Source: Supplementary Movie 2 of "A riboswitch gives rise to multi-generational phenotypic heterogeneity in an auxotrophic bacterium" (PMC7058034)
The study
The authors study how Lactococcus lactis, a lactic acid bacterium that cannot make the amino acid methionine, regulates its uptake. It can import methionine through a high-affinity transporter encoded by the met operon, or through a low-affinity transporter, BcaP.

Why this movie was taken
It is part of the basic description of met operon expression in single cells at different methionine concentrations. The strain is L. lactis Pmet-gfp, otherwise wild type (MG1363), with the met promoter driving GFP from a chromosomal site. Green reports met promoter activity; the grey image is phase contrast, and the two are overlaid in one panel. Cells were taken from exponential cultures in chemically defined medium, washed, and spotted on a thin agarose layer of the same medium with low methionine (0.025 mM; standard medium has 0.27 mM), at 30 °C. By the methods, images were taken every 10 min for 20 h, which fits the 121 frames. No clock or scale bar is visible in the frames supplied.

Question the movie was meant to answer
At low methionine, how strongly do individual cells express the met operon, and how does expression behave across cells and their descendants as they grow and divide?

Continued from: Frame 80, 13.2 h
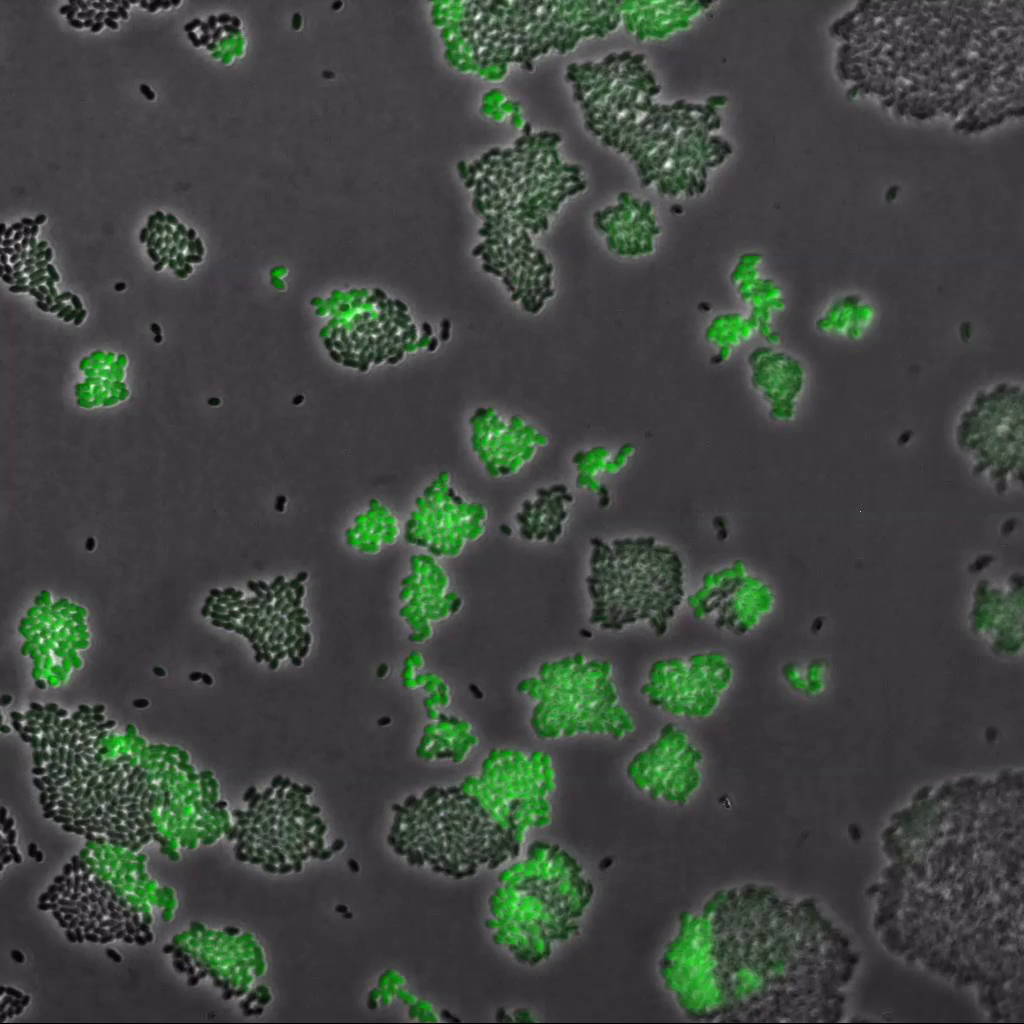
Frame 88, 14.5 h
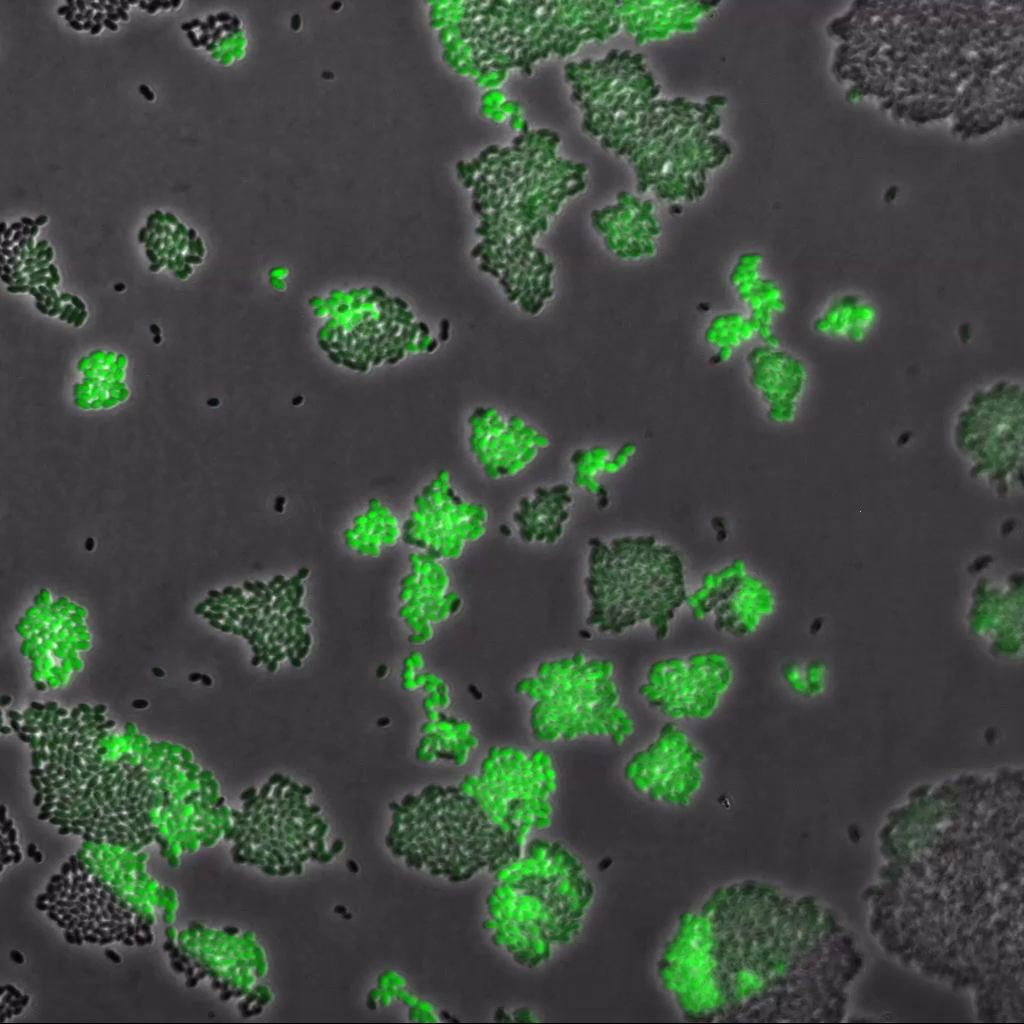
Both met states keep accumulating GFP while growth stays close to a standstill. The met-low signal rises by about three quarters, gradually and with no sudden switching of individual cells, and remains about fivefold below met-high neighbours, which themselves gain roughly 30%. Few cells reach the display limit, so this continued rise is not masked. The rise slows in both states towards the end of the interval. Colonies gain only a thin rim, about 6% in area: the triangular one extends its tip slightly, and narrow gaps between neighbouring colonies close. With so little dilution, even weak promoter activity would build up stable GFP, so the increase need not mean that transcription is accelerating.

The weak response itself is patchy. In a colony at the left margin, one part becomes clearly GFP-positive while the adjoining part stays dark, and a limited sector of a large marginal colony brightens as the rest remains almost dark. Contiguous blocks suggest that relatives share a propensity to respond, though local conditions could contribute. Several groups at the left and upper margins also remain dark, so part of the population does not visibly respond. Arrested singles still do not brighten.

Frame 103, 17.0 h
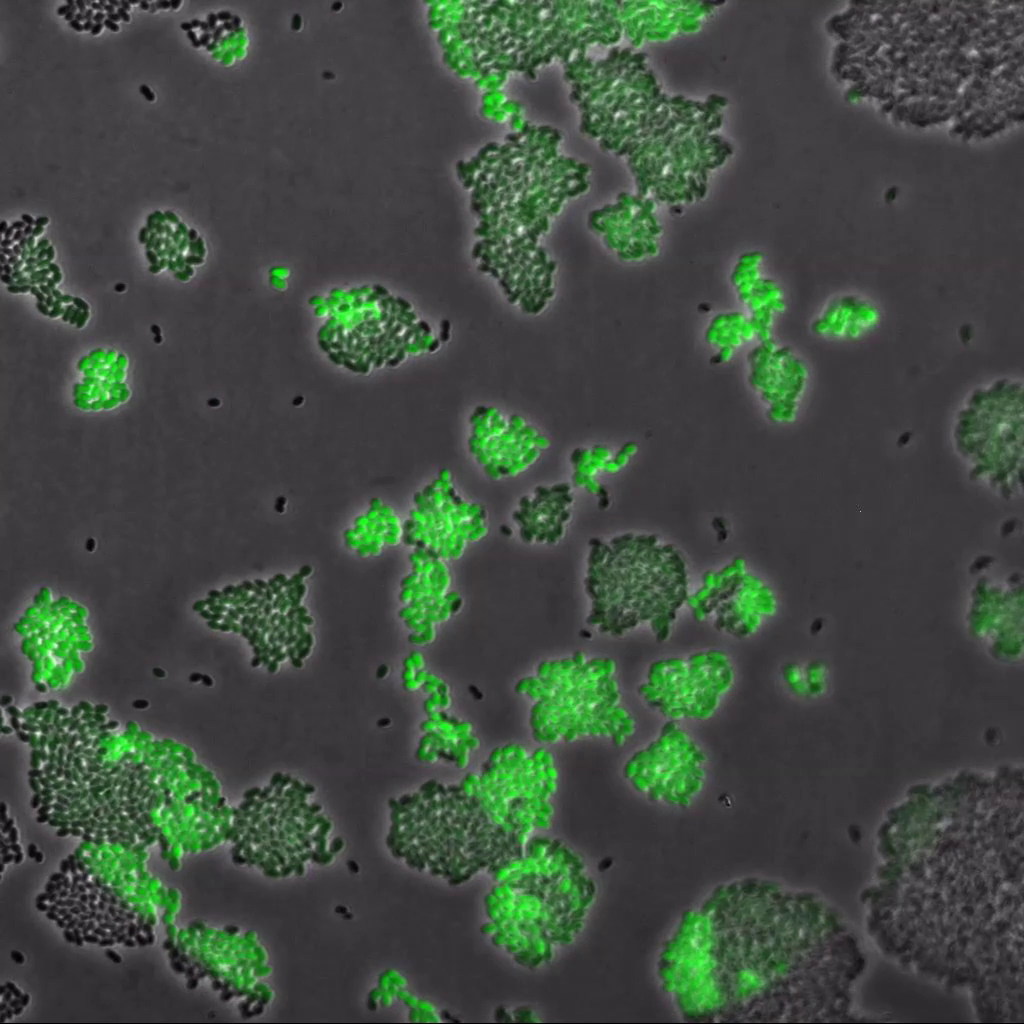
The population has settled into a near-stationary state, and the reporter passes its peak. Over 2.5 h colonies gain at most a thin rim, enough to bring two weakly GFP-positive colonies at the upper margin into contact. GFP rises a little further, is highest at about 15 to 16 h in met-high and met-low lineages alike, and has fallen by about 6% from that peak by 17 h. Met-high cells end close to their level at 14.5 h, met-low cells slightly above it.

With almost no dilution, continued GFP synthesis should still raise the signal, so production no longer exceeds loss. That need not mean the met promoter is off. Early-stationary cells of this strain can still make GFP without outside amino acids if they have sugar, and fewer can as stationary phase lengthens (PMC8719527), so translation probably winds down with energy and time rather than ending at once when methionine runs out. Internal acidification, which also dims many GFPs, could contribute.

Stable GFP now preserves each lineage's history. Bright and dark sectors remain sharp in merged colonies, and the unresponsive groups at the left and upper margins stay dark, so prolonged arrest does not equalise the states. The isolated founders still neither divide nor switch on; their viability is unknown.

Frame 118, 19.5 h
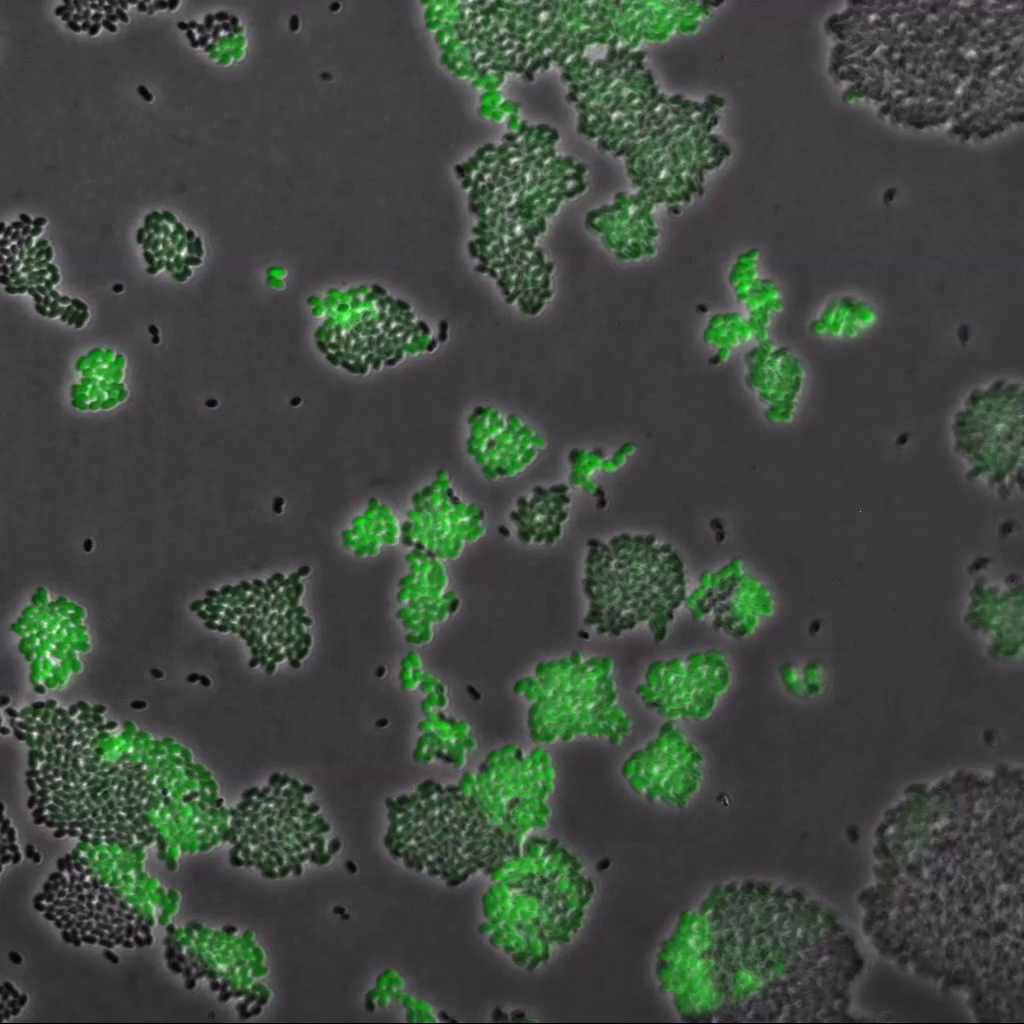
The population stays in stationary phase: colony outlines are essentially unchanged over 2.5 h, and no isolated founder resumes growth. GFP declines by about 27% in met-high and met-low lineages alike. Without growth, dilution cannot explain this, so GFP is being lost or dimmed faster than it is replaced. An equal proportional loss in both states points to a common cause. Only the deprotonated form of GFP fluoresces, and GFP in this strain reports internal pH, which falls in stationary cells that have run out of sugar and lost their pH gradient (PMC8719527), so acidification is a likely contributor. Photobleaching may add to it, but some arrested GFP-positive founders kept most of their signal through more than 12 h of earlier imaging, so steady bleaching alone is a weak explanation. Slow proteolysis is possible. The fading supports little or no net synthesis, but does not show that the met promoter has switched off.

Arrested singles fade too, and one near the colonies collapses abruptly: at about 17.5 h it loses most of its GFP within ten minutes and shrinks by about a quarter, as expected if it lost membrane integrity.

Relative differences survive. Bright and dark sectors remain sharp in merged colonies, and unresponsive groups stay dark. In this movie, then, low methionine yields met-high and met-low lineages that both grow and largely pass on their state; the late, patchy rise in met-low lineages narrowed that difference without erasing it.

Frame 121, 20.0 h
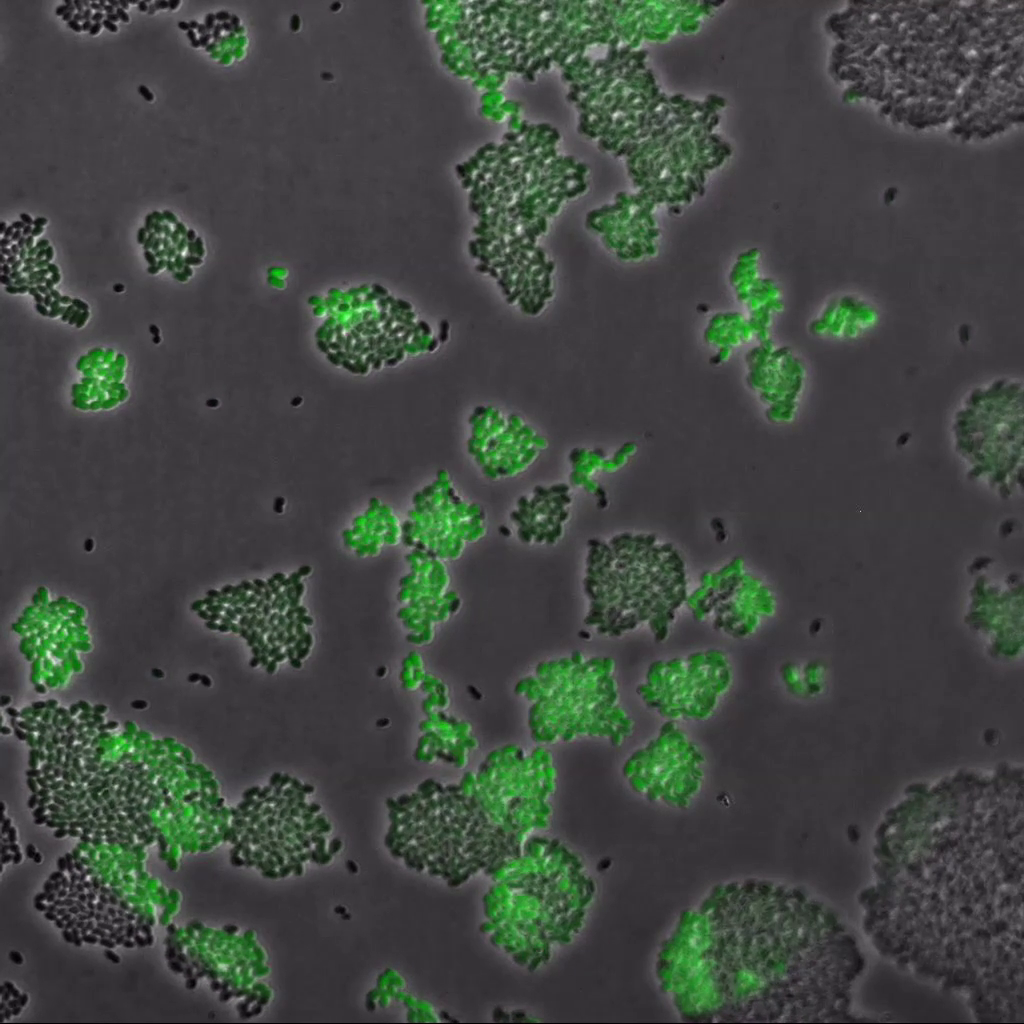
The population remains in stationary phase to the end of the recording: over these last 30 minutes no colony extends its edge, no cell visibly divides, and the isolated founders stay arrested. GFP dims by a further 4 to 7%, in met-high and met-low lineages alike, continuing the loss already under way at about the same rate. A decline shared by both states fits acidification or bleaching better than lineage-specific shutdown of the met promoter, though the reporter cannot settle this.

No met-low cell newly switches on and no met-high cell drops to the dark state, so mixed colonies keep their sharp sectors. With growth and probably most protein synthesis stopped, this persistence shows that existing GFP is retained; it is not fresh evidence that the regulatory state is still being maintained. The stronger evidence for inheritance remains the earlier growth phase, when met-high descendants stayed bright despite dilution.

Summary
*L. lactis* must import methionine, and here GFP reports activity of the met promoter, which drives its high-affinity transporter. At plating, most founders were dark and a minority carried GFP. Most cells lagged for over 4 h, as they also did with 1 mM methionine in the companion recording, so the lag is probably not specific to scarce methionine. Growth resumed cell by cell from about 4.3 h. By 7.2–9.7 h, met-low and met-high founders had formed separate lineages. Met-high descendants stayed bright despite dilution by growth, so they were still making GFP. Met-low lineages grew without visible signal, probably on met expression below detection or inherited transporter; BcaP alone supports growth poorly at this concentration (PMC7375092).

Colony expansion slowed together after about 11.3 h. Colonies with 1 mM methionine stopped at a similar time, so acid, energy or another nutrient may set the limit. From about 11.5 h GFP rose in met-high and, more weakly, in most met-low lineages. It peaked at about 15–16 h and then fell by about a third by 20 h, proportionally in both states, consistent with acidification, bleaching or slow proteolysis. Sharp bright and dark sectors persisted throughout, while many founders never grew.

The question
At low methionine, individual cells do not express met uniformly. They form met-high and met-low subpopulations, and each state is largely passed to descendants. The 7.2–12.2 h frames show this best: lineages stay bright or dark through several divisions, even within mixed, touching colonies. Inheritance is not absolute: one cell in a dark chain switches on at about 8.2 h and founds a GFP-positive sector, and a second patch appears in a dark colony at about 9.5 h. The 11.5–15.7 h frames add a weaker, patchy induction in met-low lineages, leaving a graded rather than strictly two-level pattern.

The movie answers clearly on heterogeneity and well on short-term inheritance, but only partly on strength: brightness is uncalibrated, no other methionine concentration is shown within it, and stable GFP obscures current promoter activity.

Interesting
First, met state may involve a trade-off. By about 9 h roughly two thirds of GFP-positive founders had resumed growth, against about 40% of dark ones, yet dark lineages that did grow expanded slightly faster (about 0.6 versus 0.5 doublings per hour). High met expression might help cells restart on scarce methionine but carry a cost in growth. Confidence is low to moderate: this is one field, and founder cluster size, location and focus are confounded. Lag and growth rate could be measured against initial GFP across many fields, including with a constitutive reporter.

Second, late induction followed contiguous blocks: some met-low groups brightened while adjoining or nearby groups stayed dark through 20 h. Relatives may inherit different sensitivity to methionine depletion. The pattern is clear, its cause uncertain. Lineage tracking with controlled methionine in microfluidics, plus an unstable reporter, could separate ancestry from local conditions.

Third, many isolated bright and dark founders stayed arrested for 20 h beside growing colonies. At least one probably lysed, paling abruptly at about 8.2 h, and another lost its GFP within ten minutes at about 17.5 h; the rest could be dormant, damaged or dead. Viability staining and returning them to methionine-rich medium would distinguish these.

